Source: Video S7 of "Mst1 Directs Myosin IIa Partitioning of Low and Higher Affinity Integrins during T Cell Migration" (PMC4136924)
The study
The authors compare CD4 T cells from normal (wild-type) mice and from mice with a mutation in Mst1. They image the cells as they migrate and ask what Mst1 does in cell shape, contraction and the distribution of the adhesion receptor LFA-1.

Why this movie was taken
It is the wild-type half of a pair; the other movie shows Mst1-mutant cells. Live mouse CD4 T cells express Myosin IIa, a motor protein that pulls on actin filaments, fused to GFP (green). Imaging is by TIRF, which mainly lights up the protein near the lower membrane touching the surface. Single panel, one colour, 12 frames. The frame interval is not given, and no clock is printed. The printed scale bar is 25 µm, although the cells look large for mouse T cells at that scale. The surface coating and chemokine are not stated for this movie; related experiments used ICAM-1-coated chambers and the chemokine CCL19.

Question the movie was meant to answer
Where is Myosin IIa near the lower membrane of a normal migrating T cell, and does its distribution change over time?

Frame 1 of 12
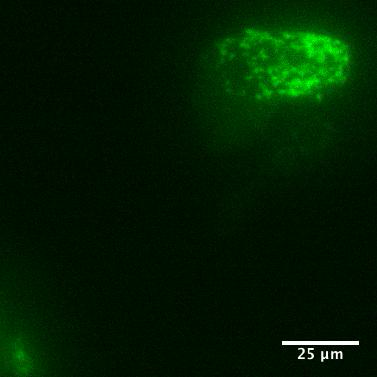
A crawling T cell couples actin polymerisation, which pushes its front outward, to Myosin IIa, which assembles into short bipolar filaments and pulls on actin. In other T cell work, this contraction squeezes the cell body forward, retracts the rear and helps LFA-1 adhesions let go of ICAM-1. Mst1 is a kinase proposed to influence this machinery, so this wild-type cell sets the reference: where motor gathers beside the lower membrane, and whether that pattern shifts as the cell moves.

At the start, one cell holds an elongated contact with the surface, and its Myosin IIa-GFP forms many puncta and short, mesh-like strands rather than an even film. These are probably clusters of filaments on cortical actin, though single filaments cannot be resolved here. The motor is already polarised: it is dense over the half farther from the bright cell at the field edge and along the flanks, and sparse with dark gaps at the opposite end. The rich end may be the contractile rear, but one frame cannot show direction of travel. Beside the contact lies haze of two kinds. A smooth lobe next to the motor-poor end is probably this cell's own body lying above the surface. A fainter area next to the motor-rich end carries a few dim puncta and is probably a weakly expressing neighbour. The cell at the field edge shows only a small, weak patch, suggesting limited contact or lower expression.

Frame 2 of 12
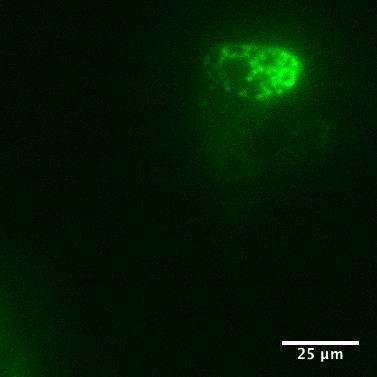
The T cell is pulling in its motor-rich end while its overhanging body extends out to one side, so its front is probably no longer the motor-poor end of the old axis. The motor-rich edge has withdrawn by roughly a third of the original contact length, which supports the guess that it is the contractile rear. The motor-poor margin has advanced only slightly, marked by a few faint puncta. The smooth haze beside the contact, however, has reached roughly 6 to 10 µm farther by the printed bar, and the flank opposite it has drawn in by about 5 µm. The attached footprint is therefore shrinking while the body already moves across it.

Myosin IIa is now packed into a tighter, brighter cap at the rear. Clusters in the front half and the dark gap among them have kept their places on the surface, so the network has not been dragged together as a whole. The cap itself has rearranged too much to match cluster for cluster; local contraction, new filament assembly and closer membrane contact could all contribute.

The cell at the field edge has lost its distinct patch and left only haze, so it has probably detached locally or moved partly out of the field. The dim punctate neighbour stays where it was.

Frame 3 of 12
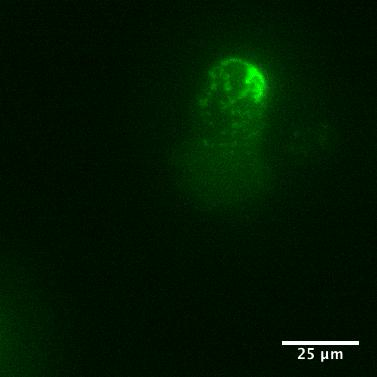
The T cell is turning into the direction its overhanging body took: its rear keeps retracting while it makes new contact out to that side. The motor-rich edge has withdrawn by more than a third of the previous contact length, and its Myosin IIa has condensed from a broad mesh into a compact crescent, with a thin arc continuing along the neighbouring margin. The crescent lies over surface that already carried bright mesh, and motor there has become denser. Contraction has probably gathered the network locally, but rear membrane peeling off the surface would also remove the rest of the motor from view.

Sparse, faint Myosin IIa puncta now reach into the area beside the old contact where there was only haze. This supports haze as cell body above the surface, now partly settling onto it; low motor there would suit a young, protruding region. The haze beyond is stronger and has moved farther the same way, so much of the cell probably still overhangs that side. The motor-poor end of the old axis has barely advanced, so the cell is now extending roughly across that axis.

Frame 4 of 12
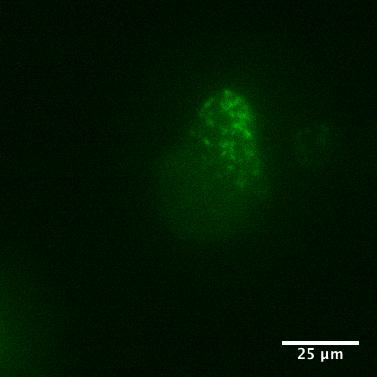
The T cell has completed its turn and now moves as a unit along the new direction. The old rear margin has left the surface, while the opposite end of the contact has advanced by a similar distance, roughly 11 to 14 µm by the printed bar, so the footprint has shifted with little change in length. The haze has also moved on, ahead and to one side, which supports it being overhanging cell body that leads the attached part.

Myosin IIa has changed its arrangement: the dense crescent is gone, replaced by separate clusters through the contact, concentrated at the rear and along one flank. The surface under the crescent now lies behind the cell, so its filaments have disassembled or left with the retracting membrane. Farther forward, many of the clear clusters sit where faint puncta sat one frame ago. The cell has therefore probably strengthened sites already on its cortex while moving over them, by adding filaments or by pressing closer to the surface. The rear cap looks transient, perhaps belonging to one retraction step rather than being a fixed feature of this cell.

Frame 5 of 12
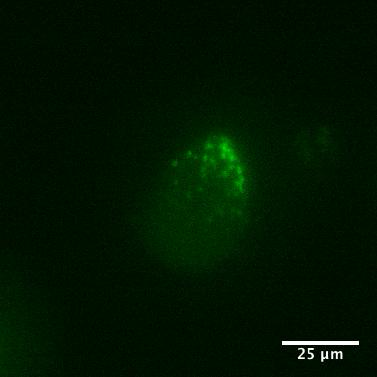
The T cell keeps crawling the way its overhanging body leads, and is again pulling in its rear. The rear margin has withdrawn about 15 µm by the printed bar, while faint puncta and the haze have moved forward by roughly 10 to 13 µm, so the body is following without a large lag.

Myosin IIa has regathered at the trailing end and along one flank, where separate clusters now form a nearly continuous, curved band. This band lies over clusters that were in the middle of the contact one frame ago, and those have kept their places on the surface while the cell slid past them. The rear is therefore probably rebuilt where it arrives, from clusters that stay put and brighten, by filament assembly, local contraction or closer membrane contact. It does not look like motor hauled across the surface. Ahead of the band the contact has thinned to a few puncta, and the leading region shows mostly haze, so the front is either poor in motor or held above the surface.

A few isolated puncta have newly appeared along the opposite rear-side margin, where there was only haze. They may be small contacts made as that side settled.

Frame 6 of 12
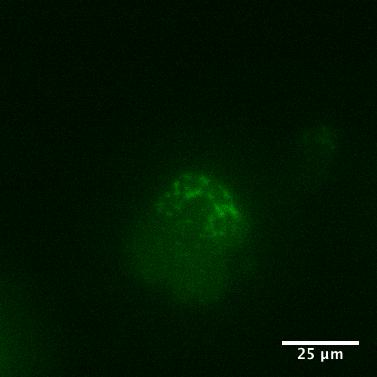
The T cell takes another step the same way: its rear margin and its overhanging front have both moved roughly 12 to 13 µm by the printed bar, so retraction and advance are about matched. The front haze now has two lobes with a shallow notch between them, perhaps two protrusions testing different directions, though out-of-focus cell body could look the same.

Myosin IIa has spread from the one-sided band into an arch around the rear and both flanks. Its puncta have become a looser, dimmer mesh of short strands around a motor-poor centre. Both brightest parts of the arch lie over surface where the last frame showed haze or only faint puncta, while the former bright rear has left the surface. Where faint puncta can be matched, they hold their places on the surface as they brighten. This agrees with a rear that is rebuilt farther forward at each step, by filament assembly or by cortex settling closer to the surface.

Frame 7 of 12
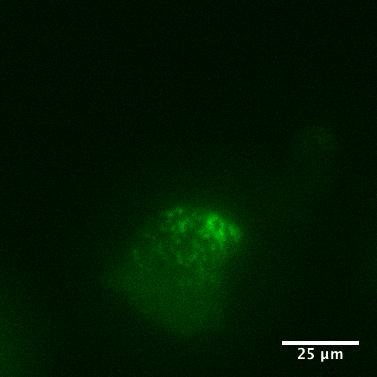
The T cell takes another matched step, its rear margin and leading haze each moving roughly 11 µm by the printed bar. The notch between the two front lobes has filled, leaving one broad, tapering front with a side corner. If those lobes were competing protrusions, neither was withdrawn; they more likely belonged to one spreading front.

Myosin IIa has become lopsided again: the arch has given way to a bright, dense cluster at one rear corner, with weaker puncta along the rest of the rear. This cluster overlies surface where the flank mesh lay one frame ago. Motor near the membrane may therefore hold its place on the surface and strengthen as the rear catches up, through filament assembly or local contraction, although closer membrane contact would also brighten it. Fine puncta now dot the formerly motor-poor centre and reach toward the front, perhaps as new filaments form or cortex settles onto the surface.

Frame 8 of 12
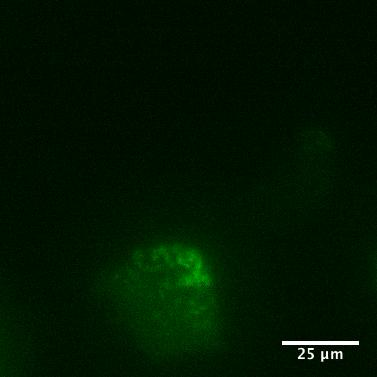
The T cell retracts its rear again, this time somewhat faster than it advances: the rear margin has withdrawn about 12 µm by the printed bar and the leading haze has moved roughly 7 µm, so the cell has shortened slightly. Contraction may be outrunning protrusion here, although a thin front above the surface could be missed.

Myosin IIa has consolidated into a curved band across the rear that hooks forward along one flank. It is still brightest on the same side as before, with strands looping around small dark gaps. The bright cluster's former site has left the surface, and the new band lies where fine or weaker puncta sat one frame ago, including at the opposite flank. This supports motor building up locally as the rear arrives, though closer membrane contact or cortex drawn together by contraction would look similar.

The region just ahead has thinned, while a few faint puncta have appeared farther forward on the motor-rich flank, possibly new assembly sites.

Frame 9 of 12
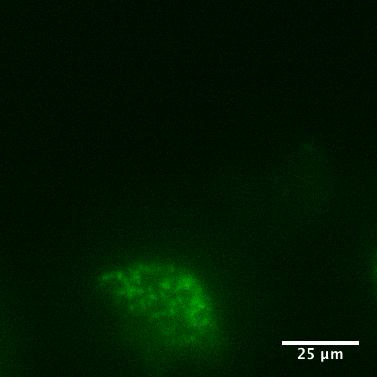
The T cell takes a shorter step and spreads a wider Myosin IIa-bearing contact. Its rear has withdrawn only about 6 to 7 µm by the printed bar, roughly half the previous step, and the leading haze has moved a little farther the same way.

Myosin IIa has loosened from the curved rear band into separate puncta and short strands across most of the contact, still densest along the same flank. Clear puncta fill the region that had thinned, and a cluster now sits near the faint puncta I called possible assembly sites, which supports that idea. Nearby cortex settling onto the surface would also brighten it, and could explain so broad a gain.

On the opposite flank, a motor-containing point reaches out where there was mostly haze and one faint punctum. It is probably a side attachment left behind as the cell advances, though a small protrusion is possible. The looser motor and slower rear appear together, perhaps a pause between strong contractions.

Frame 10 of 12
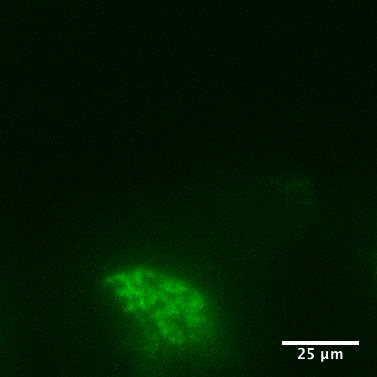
The T cell's rear has nearly stalled, and Myosin IIa now loads almost the whole contact. The rear withdrew only about 1 to 4 µm by the printed bar, while puncta and strands reach several micrometres farther forward and the leading haze now runs out of the field. The front is therefore probably still settling or extending ahead of a held rear, although its full advance cannot be measured.

Myosin IIa has thickened from separate puncta into a connected, more even mesh around dark gaps, with the former one-sided bias largely gone. The matching clusters have barely moved on the surface, so the mesh filled in where it stood. Filament assembly could do this, but closer membrane contact would also brighten everything at once. The pause is thus not simply a lack of motor near the membrane, which qualifies my last note; strong adhesion may be resisting contraction, or motor spread away from the rear may pull less effectively. In dendritic cells in channels, slow phases coincide with Myosin IIA enrichment toward the front and less at the rear (PMC4491822), though the rear here has not lost motor.

The side point barely moved and still carries motor, favouring a persisting attachment over a growing protrusion. Behind, the very faint neighbour's patch shifted roughly 12 µm, so the stall probably belongs to this cell.

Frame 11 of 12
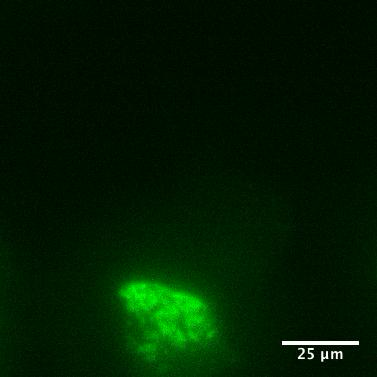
The T cell's side attachment begins to yield while its rear still advances slowly and Myosin IIa becomes denser beside the membrane. The rear margin has withdrawn only about 2 to 4 µm by the printed bar, least at the flank away from the side point, but the side point itself has drawn in about 6 µm and become blunt. That attachment has probably started to let go, which fits my idea that adhesion was resisting contraction, with motor loading before the point yielded; the adhesions themselves are not labelled.

Myosin IIa has thickened from an open mesh into dense plaques, heaviest along the whole rear edge and at the former side point, with narrowed dark gaps between them. In the middle of the contact these plaques stand where the mesh stood, so they filled in locally; only the rear edge and side point moved inward. Added filaments and local packing could both do this, but signal rose across most of the contact, so closer membrane contact probably contributes. Ahead, distinct puncta have appeared where there was haze, suggesting the front is settling onto the surface or starting new assembly.

The faint neighbour has lost its compact patch and now shows as a broad, very dim haze reaching close to this cell's rear, so it has probably moved closer and lies mostly above the surface.

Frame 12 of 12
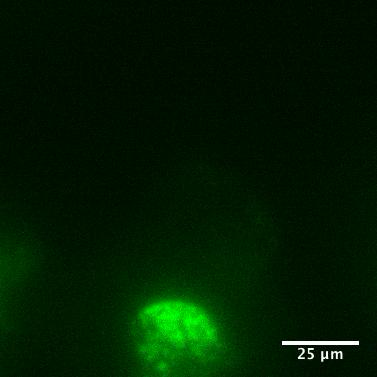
The T cell finishes clearing its trailing attachment and resumes a fuller step. The former side point has drawn in about 9 µm by the printed bar, the neighbouring rear about 8 µm, and the motor-rich side of the rear only about 4 µm, so the lopsided rear has become a smooth dome. The attachment had therefore probably only partly let go in the last frame.

Myosin IIa again forms a rear cap, continuing forward along one flank, with dense plaques divided by a narrow cleft. The former side point's flank is dimmer, and the front holds weaker puncta, one newly bright. A smooth, rounded rear fits cortex under tension, though tension is not measured. Front advance cannot be judged, because the cell is leaving the field; another cell appears only as haze at its edge.

Across the movie, this wild-type cell repeatedly concentrates motor at its rear, loosens it and rebuilds it farther forward. Mst1's contribution needs the mutant comparison.

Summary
A crawling T cell pushes its front out with actin and uses Myosin IIa to pull in its rear; in other T cell work, this pulling also helps LFA-1 adhesions let go. Here one wild-type cell began with an elongated contact and a motor-rich end (frame 1), pulled that end in as its overhanging body reached out sideways and the motor condensed (frames 2-3), and turned. From frames 4 to 8 its rear moved about 10 to 15 µm per frame by the printed bar, behind a motor-poor front that probably overhung the surface. Myosin IIa gathered at the rear, loosened and regathered farther forward. The rear slowed in frame 9 as motor spread across the contact, and nearly stalled in frame 10 with a side point still attached. Motor then became denser, the side point drew in (frames 11-12), and a smooth, motor-rich rear cap formed. Speeds cannot be given, because the frame interval is unknown and the bar makes the cells look too large.

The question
Myosin IIa near the lower membrane forms puncta, short strands and plaques, usually densest at the trailing edge and along one flank, and sparse toward the front. Its distribution does change: a crescent (frame 3), scattered clusters (4), a curved band (5), an arch (6), a corner cluster (7), a curved band again (8), a broad spread (9-10), dense plaques (11), and a rear cap (12). The movie answers the question partly. Position and change are clear for this cell, but it is one cell, with no clock, and its front runs out of the field from frame 10. TIRF brightness mixes motor amount with membrane closeness, so assembly and membrane settling or lifting cannot be fully separated. In the mutant movie at least one crawling cell also packs motor at its trailing end, so rear gathering alone does not show what Mst1 does; that needs many cells of each kind.

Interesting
First, motor clusters mostly kept their places on the surface from one frame to the next while the cell moved over them, and many brightened as the rear arrived (clearest in frames 3-11). The pattern largely faded within two frames, so it is unlikely to be a permanent feature of the coating. The rear cap is therefore probably rebuilt from clusters that stay put, rather than carried along with the cell. Confidence is moderate for the fixed positions and low for the cause, which could be filament assembly or closer membrane contact. Faster TIRF with photobleaching of Myosin IIa-GFP, alongside a membrane marker, would test this.

Second, motor spread across the contact as the rear stalled and became denser as the side point began to let go (frames 9-12). The cell may load contraction against an adhesion until it yields. Alternatively, spreading motor away from the rear may itself slow the cell: in dendritic cells, Myosin IIA at the front goes with slow phases (PMC4491822). The order is fairly clear, the cause is not, and it happened once. Imaging LFA-1 with traction force, and blocking myosin with a non-phototoxic blebbistatin derivative, would test it.

Third, the turn placed new contact beside the old axis, where the overhanging body already lay and had extended (frames 1-4). An overhanging body may set direction before attachment. Confidence is low; combined TIRF and 3D imaging of actin would help.

